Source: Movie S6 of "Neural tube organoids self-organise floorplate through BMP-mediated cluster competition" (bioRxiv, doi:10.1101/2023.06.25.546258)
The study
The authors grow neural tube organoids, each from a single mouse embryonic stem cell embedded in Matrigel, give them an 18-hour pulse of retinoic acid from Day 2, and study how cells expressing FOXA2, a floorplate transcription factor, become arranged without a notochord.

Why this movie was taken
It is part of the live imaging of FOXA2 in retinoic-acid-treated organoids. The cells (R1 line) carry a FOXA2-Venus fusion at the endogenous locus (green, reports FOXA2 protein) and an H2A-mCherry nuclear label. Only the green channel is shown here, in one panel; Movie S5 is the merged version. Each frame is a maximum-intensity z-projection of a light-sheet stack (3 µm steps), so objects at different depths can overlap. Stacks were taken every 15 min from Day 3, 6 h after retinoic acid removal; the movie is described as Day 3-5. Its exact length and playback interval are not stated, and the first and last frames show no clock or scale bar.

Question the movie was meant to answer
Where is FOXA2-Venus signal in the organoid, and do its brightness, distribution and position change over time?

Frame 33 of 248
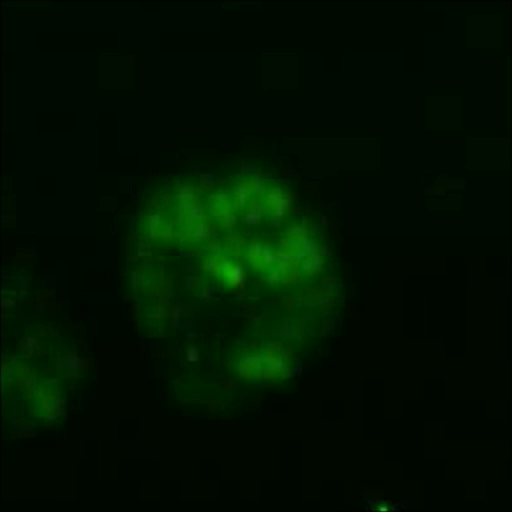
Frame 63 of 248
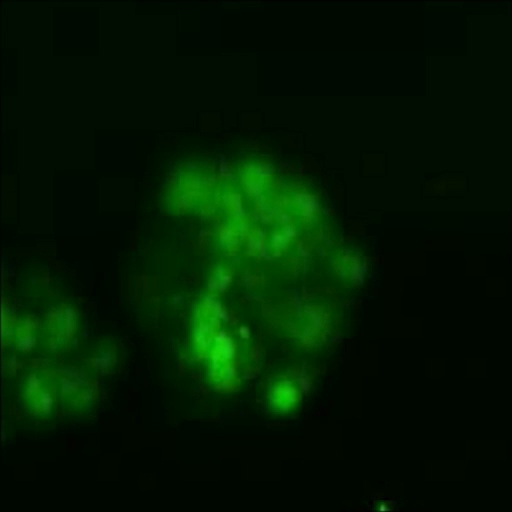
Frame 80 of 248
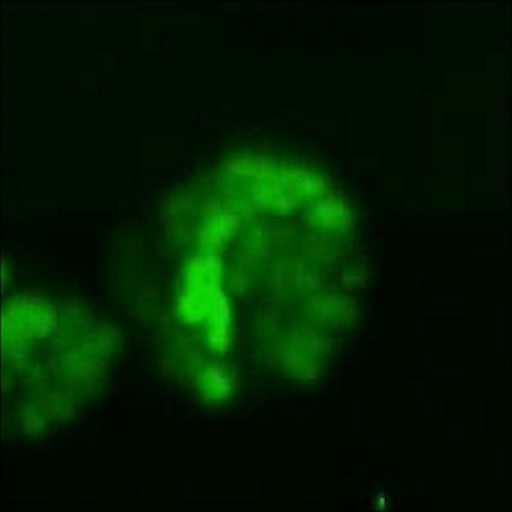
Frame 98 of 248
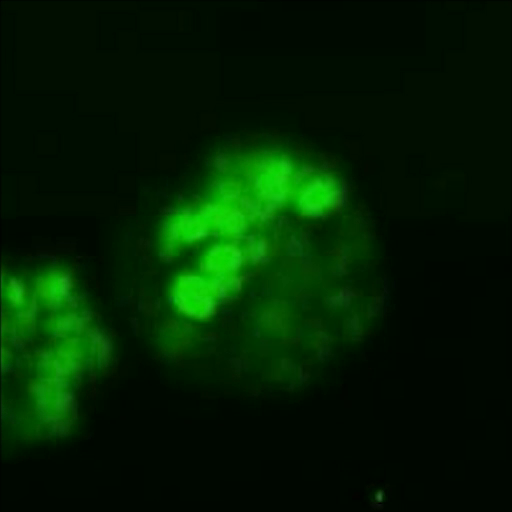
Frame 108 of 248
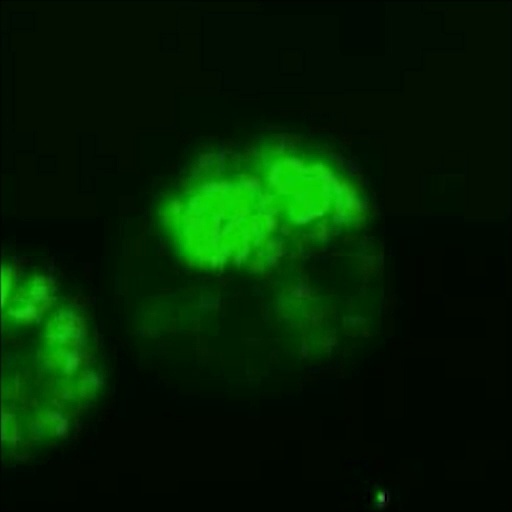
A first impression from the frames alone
A minority group overtakes the larger, earlier domain in FOXA2 level and then joins it. Seen: at frames 33-43 most positive cells lie in the broad domain and only a small group sits at the opposite edge. By 57-85 that group is much brighter than the broad domain, and it then moves inward and joins the edge part of that domain by 98-108. Inference: winning cells are not predicted by early domain size. A threshold in FOXA2 self-activation, with high cells then sorting toward other positives, could explain it. The level reached and the final site may be set separately.

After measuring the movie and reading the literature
Small FOXA2 group brightens, then merges with larger
In this one neural tube organoid, a small FOXA2 group opposite the main FOXA2 patch comes to contain the brightest cells, becomes linked to the patch by a chain of positive cells, and fuses with what remains of it; where the fused cells came from could not be traced, and the paper already shows this organoid as its example of 'sorting'.

The finding rests on one organoid, and its key test, tracing the final core back to its founders, could not be completed. Of 6-12 bright core nuclei per frame, none was followed back to the chain or broad domain and at most one to the edge group; the same tracker recovered an easy isolated cell in only 2 of 4 settings. Ancestry is therefore unknown.

What is seen is narrower. Every fifth frame is a duplicate, so frames 33-108 span about 15 h. At frame 33 a small group opposite the broad FOXA2 domain holds a tenth of its Venus signal. From frames 56-58 the group's brightest cells exceed those of the broad domain by 1.2-1.4 fold, until about frame 85. The typical positive pixel does not differ clearly, and H2A-mCherry is 1.1-1.3 fold higher in the group, so packing or depth may contribute; after H2A correction the advantage vanishes at frames 70-73.

From frame 59 a chain of positive cells spans the gap. Flow there is downward at frames 56-60 but not after frame 65, when the group itself moves upward. The two appear to meet; recruitment is possible but not shown. Total signal of the group passes the broad domain only if the chain is counted with it.

The bright mass then rises further than FOXA2-low tissue with little rotation and fuses with the top arc at frame 95. That arc had brightened in place and held 41% of bright pixels at fusion, while the rest of the broad domain faded. The best reading is coalescence with partial fading, not victory of a minority. The inference that early size fails to predict winners is not supported, and a self-activation threshold is untestable here.

Brightening followed by joining was seen in 0 of 2 other organoids. In Movie S4 the survivor was slightly smaller at frame 33 but about equal at frame 17, and rivals went extinct; Movie S2 is undecidable.

The source paper already uses this organoid as its sorting example. Fig. 2D outlines the two clusters and plots their totals; the traces appear to swap labels near 9-10 h, and on that reading cross near 14 h. Fig. 1, Fig. S2 and the supplement add no further analysis of this event. Coalescence of islands is also known in gastruloids. What remains unstated is the brightness lead and the bridging chain, a small single-organoid detail.

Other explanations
(a) The edge group alone founds the final core (reader): about 10%. For: its cells are brightest first; kymograph shows its bright mass rising continuously. Against: 41% of bright pixels at fusion lie in the top arc; total signal does not clearly lead with the strict boundary. Not excluded by tracking.
(b) The edge group recruits cells from the broad domain: about 20%. For: downward flow f56-60 and the bridging chain. Against: no downward flow after f65, group moves up instead, no core nucleus traced to the broad domain.
(c) Depth, compaction or mitosis produces the brightness: about 15% as main cause, likely a contributor. For: H2A 1.1-1.3x higher; advantage vanishes after H2A correction at f70-73; transient spots. Against: upper-tail excess after H2A correction at f56-66 and f76-85.
(d) Rotation of the organoid: under 5%; net 3-5 deg.
(e) Joining is only overlap in projection: about 10%. Authors inspected x,z views of plotted movies, but warn sorting may be overestimated.
(f) FOXA2 self-activation threshold: not testable here.
(a) and (b) are variants within or beside the main reading, so figures need not sum to 100.

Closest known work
Nearest: source preprint 10.1101/2023.06.25.546258 (opened): same organoid, same two clusters, coalescence and totals already shown. Left over: only that the smaller group's brightest cells lead, in one organoid, and that a chain bridges the two.
PMC9033300 (opened): gastruloid E-cadherin islands flow, sort and coalesce at one pole. Same: islands coalesce. Differs: endoderm; no level reversal in passages read.
PMC13082785 (opened): zebrafish neural progenitors; early Shh response imperfectly predicts fate, and sorting is cited as later correction. Differs: in vivo, no FOXA2 clusters.
PMC8159931 (opened): human neural tube organoids, FOXA2 scattered then patterned. Differs: no live FOXA2 tracking in passages read.
PMC7788919 (abstract only): differential-adhesion sorting in ES-cell aggregates.
Published version of the source not found by search.

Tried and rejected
Forward tracking: 23 of 110 tracks had 8+ points; not usable for ancestry. Backward tracking at 5 settings: 0 of 6-12 core nuclei reached chain or broad domain by f60. Control: lone cell recovered in 2 of 4 settings; the central cell at f66 was followed back to f58-60 in 3 of 4, but to y 253 in one and y 300 in two, so its identity is not secure. My earlier claim that a chain was recruited from the broad domain is therefore withdrawn as a finding. Angular kymograph: invalid, mask merges with neighbour; the flow values in that call share the same mask step in a cropped window and are approximate. First half/half domain split replaced by explicit, then two alternative hand-set boundaries. Depth: no stack; H2A only a rough proxy. Fig. 2D graph could not be re-analysed numerically.

